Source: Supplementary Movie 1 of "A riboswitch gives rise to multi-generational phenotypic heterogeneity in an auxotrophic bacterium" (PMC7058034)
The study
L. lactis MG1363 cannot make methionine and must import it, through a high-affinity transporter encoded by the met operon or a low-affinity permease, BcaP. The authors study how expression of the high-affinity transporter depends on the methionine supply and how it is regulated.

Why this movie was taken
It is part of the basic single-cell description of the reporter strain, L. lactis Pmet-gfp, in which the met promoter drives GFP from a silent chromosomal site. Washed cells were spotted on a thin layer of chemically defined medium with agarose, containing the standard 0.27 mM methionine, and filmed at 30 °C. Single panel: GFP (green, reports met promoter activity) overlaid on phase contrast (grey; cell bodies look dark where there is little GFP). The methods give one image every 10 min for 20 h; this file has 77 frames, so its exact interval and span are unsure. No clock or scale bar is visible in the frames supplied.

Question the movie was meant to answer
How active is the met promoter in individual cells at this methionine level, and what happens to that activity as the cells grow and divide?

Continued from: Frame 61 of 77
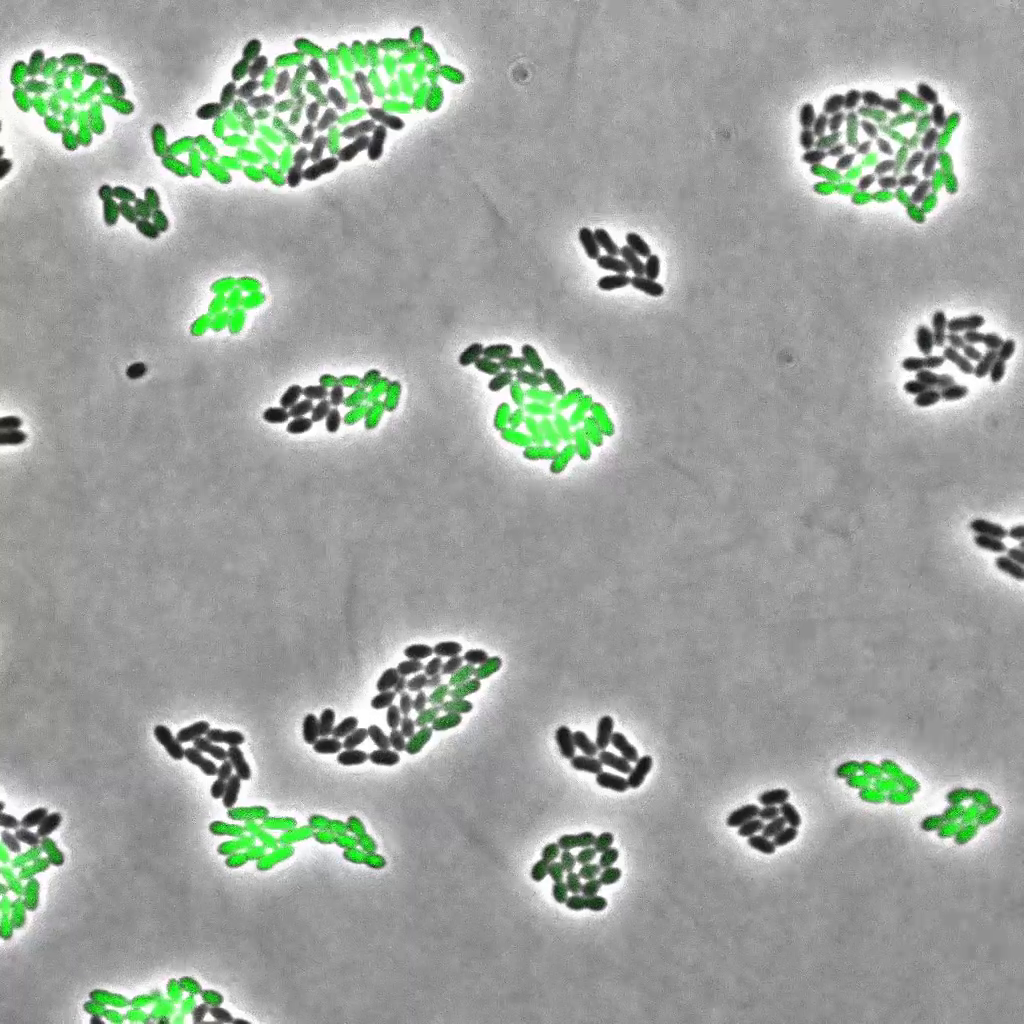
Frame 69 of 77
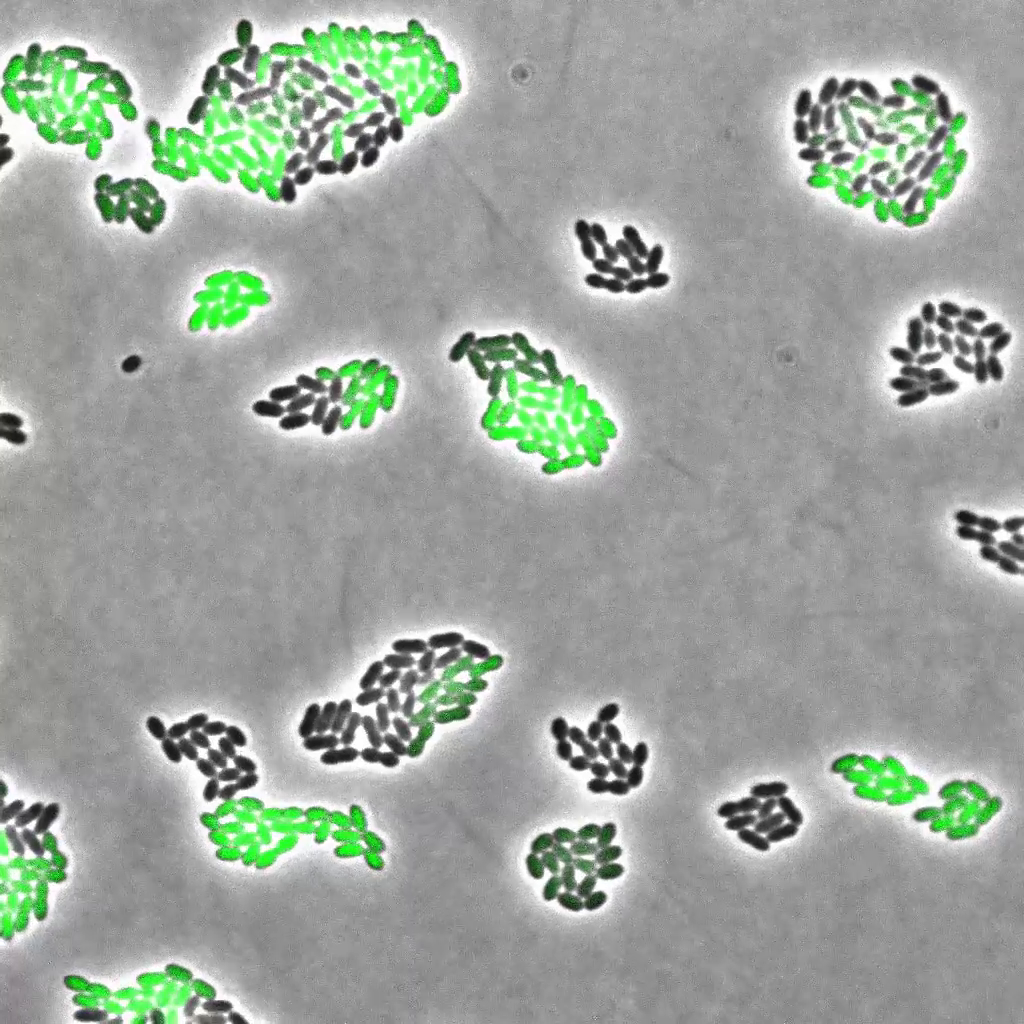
Promoter state still follows descent as colonies grow less than twofold and mostly rearrange under growth pressure. In the small mixed colony, the recently joined negative cells elongate and pack into a parallel row, closing the notch between the two families. They remain without detectable GFP, while the expressing band along the opposite edge brightens by nearly a fifth, so shared growth space still brings no convincing switch.

The contact between dim and bright families broadens as cells on both sides elongate into it, yet the boundary stays sharp. The dim cells there brighten by about a quarter, but so does the dim family that still touches no bright cells, so neighbours are not needed for the rise. That argues against local contact, or a steep local methionine gradient, setting each family's level; a slow change shared by the whole medium could still drive the common increase.

Several all-negative families divide into shorter daughters without gaining GFP, while the small, brightest isolated family mainly enlarges. Outer cells in the larger expressing colonies look dimmer than central ones, but neighbours' summed light may explain this, so it need not mean lower promoter activity. The isolated cell remains undivided.

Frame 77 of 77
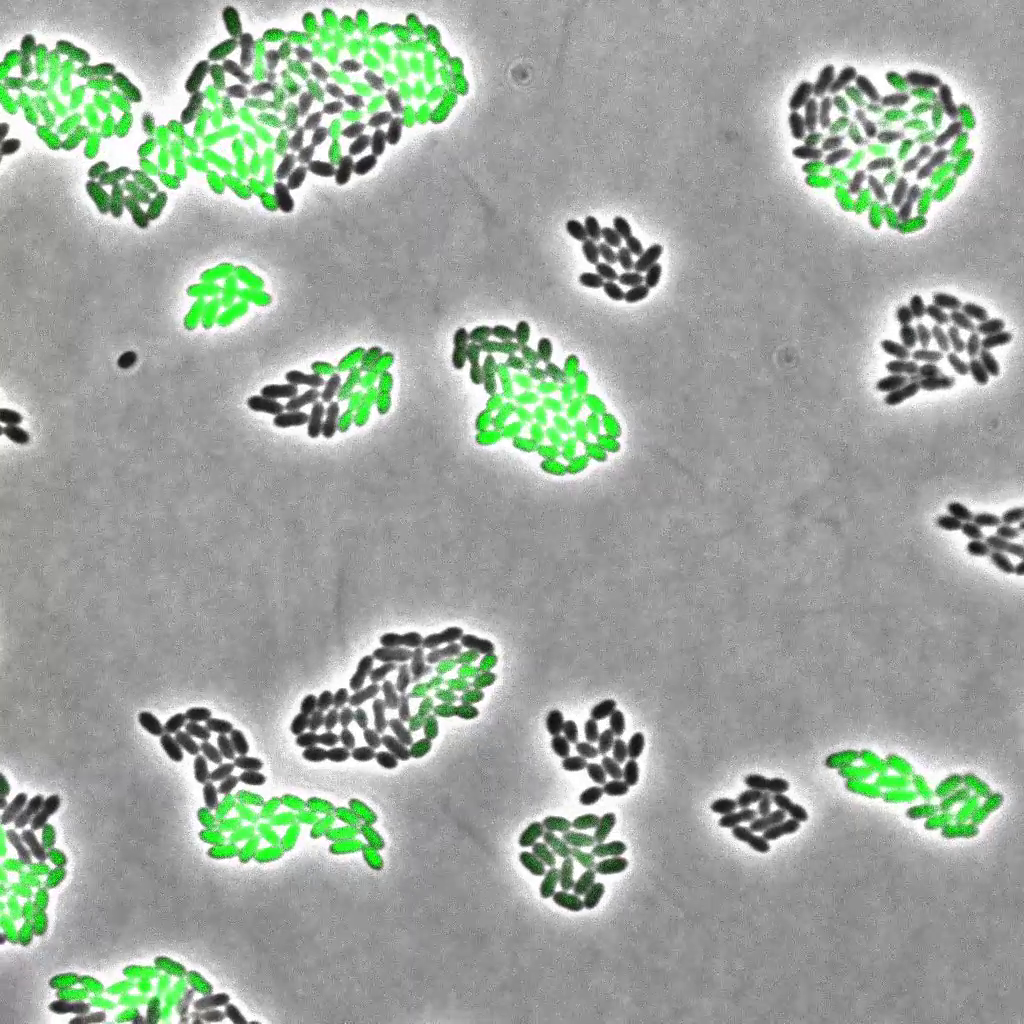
Both promoter states last to the end of the movie, passing through more divisions without a convincing switch from negative to positive or back. In the small mixed colony, the parallel row of elongated negative cells constricts and splits into shorter daughters, still without detectable GFP. The expressing band also divides, and its daughters are slightly brighter than their parents. Contacts increase too: a dim family reaches a bright one, another two neighbouring bright families touch, and a negative family presses against bright cells, yet dim, bright and negative lineages remain distinct.

At 0.27 mM methionine, then, clonal cells sharing one medium hold negative, weak or strong met promoter activity, and descendants inherit that state, though not a fixed level. The moderate family has grown a little over fourfold in area and should have kept less than a quarter of its founders' brightness; it is instead about 1.6 times as bright. The three dim families are about 2.5 to 4 times brighter than at the start. Expressing lineages therefore make GFP faster than growth dilutes it, while negative ones stay dark. Inheritance probably reflects a regulatory state that survives cell division, but the movie cannot identify the regulator. Only two to three generations are covered, so rare or slow switching remains possible. The isolated cell neither grows nor divides.

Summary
*L. lactis* MG1363 must import methionine, and GFP here reports activity of the promoter driving its high-affinity transporter, not uptake itself. At frame 1, cells on 0.27 mM methionine are already split into strong, weak and undetectable expressers. About two in five frames repeat the image before them, leaving about 45 distinct images. At the published 10 min per image they would span about 7 h, but the file may have been thinned, so frame numbers are safer.

By frame 25, many pairs have elongated and divided, and daughters match their parents. Until then expressers differ: some families brighten, while the positives of the small mixed group lose about a third of their GFP brightness, close to dilution alone. From about frames 33 to 43, the moderate and dim families brighten as they grow, and the positives of the small mixed group follow after frame 43. By frame 61, negative and expressing families share colonies but remain distinct. By frame 77, starting pairs have passed through two to three generations without a convincing switch from negative to positive or back. A regulatory state that survives division would explain this, but the movie does not identify one.

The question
Individual cells differ sharply at this methionine level: the met promoter is strongly active in some, weakly active in others and not detectably active in many (frame 1). As cells grow and divide, descendants keep their family's state (frames 18 to 77), but expressers do not hold a fixed level. The clearest case is the moderate family touching a negative one. Both grow more than fourfold in area, the negative family stays dark, and the moderate one ends about 1.6 times as bright as it began, where dilution alone would leave less than a quarter.

The movie answers clearly that activity is heterogeneous and inherited over two to three generations. It answers only partly how active the promoter is, because the brightest signal saturates and GFP is not calibrated. Rare switching, mechanism and dependence on methionine supply remain untested by this movie alone.

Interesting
1. Expressing lineages raise their output late in the movie. Three dim families end about 2.5 to 4 times brighter than they began, one after fading almost out of detection, and the rise occurs without contact with bright cells. Falling methionine could be inducing lineages already able to respond. Confidence is high that the displayed signal rises and low about why, since drift in illumination or display scaling could add to it; families changing in opposite directions early on argue against scaling alone. Calibrated GFP with methionine replenished partway would test it.

2. Promoter state shows no obvious growth cost or benefit. The touching moderate and negative families begin as pairs and reach almost equal areas by frame 77. Negative cells may get enough methionine through BcaP, a low-affinity route known in this species (PMC7375092). Confidence is moderate for similar growth and low for the cause. Lineage growth rates at lower methionine, with and without *bcaP*, would test it.

3. One isolated, negative cell never grows or divides, its area staying constant within a few percent, yet it stays dark in phase contrast. It could be dormant, damaged or short of methionine. Confidence is high that it does not grow and low about why. Viability dye and a methionine pulse would help.

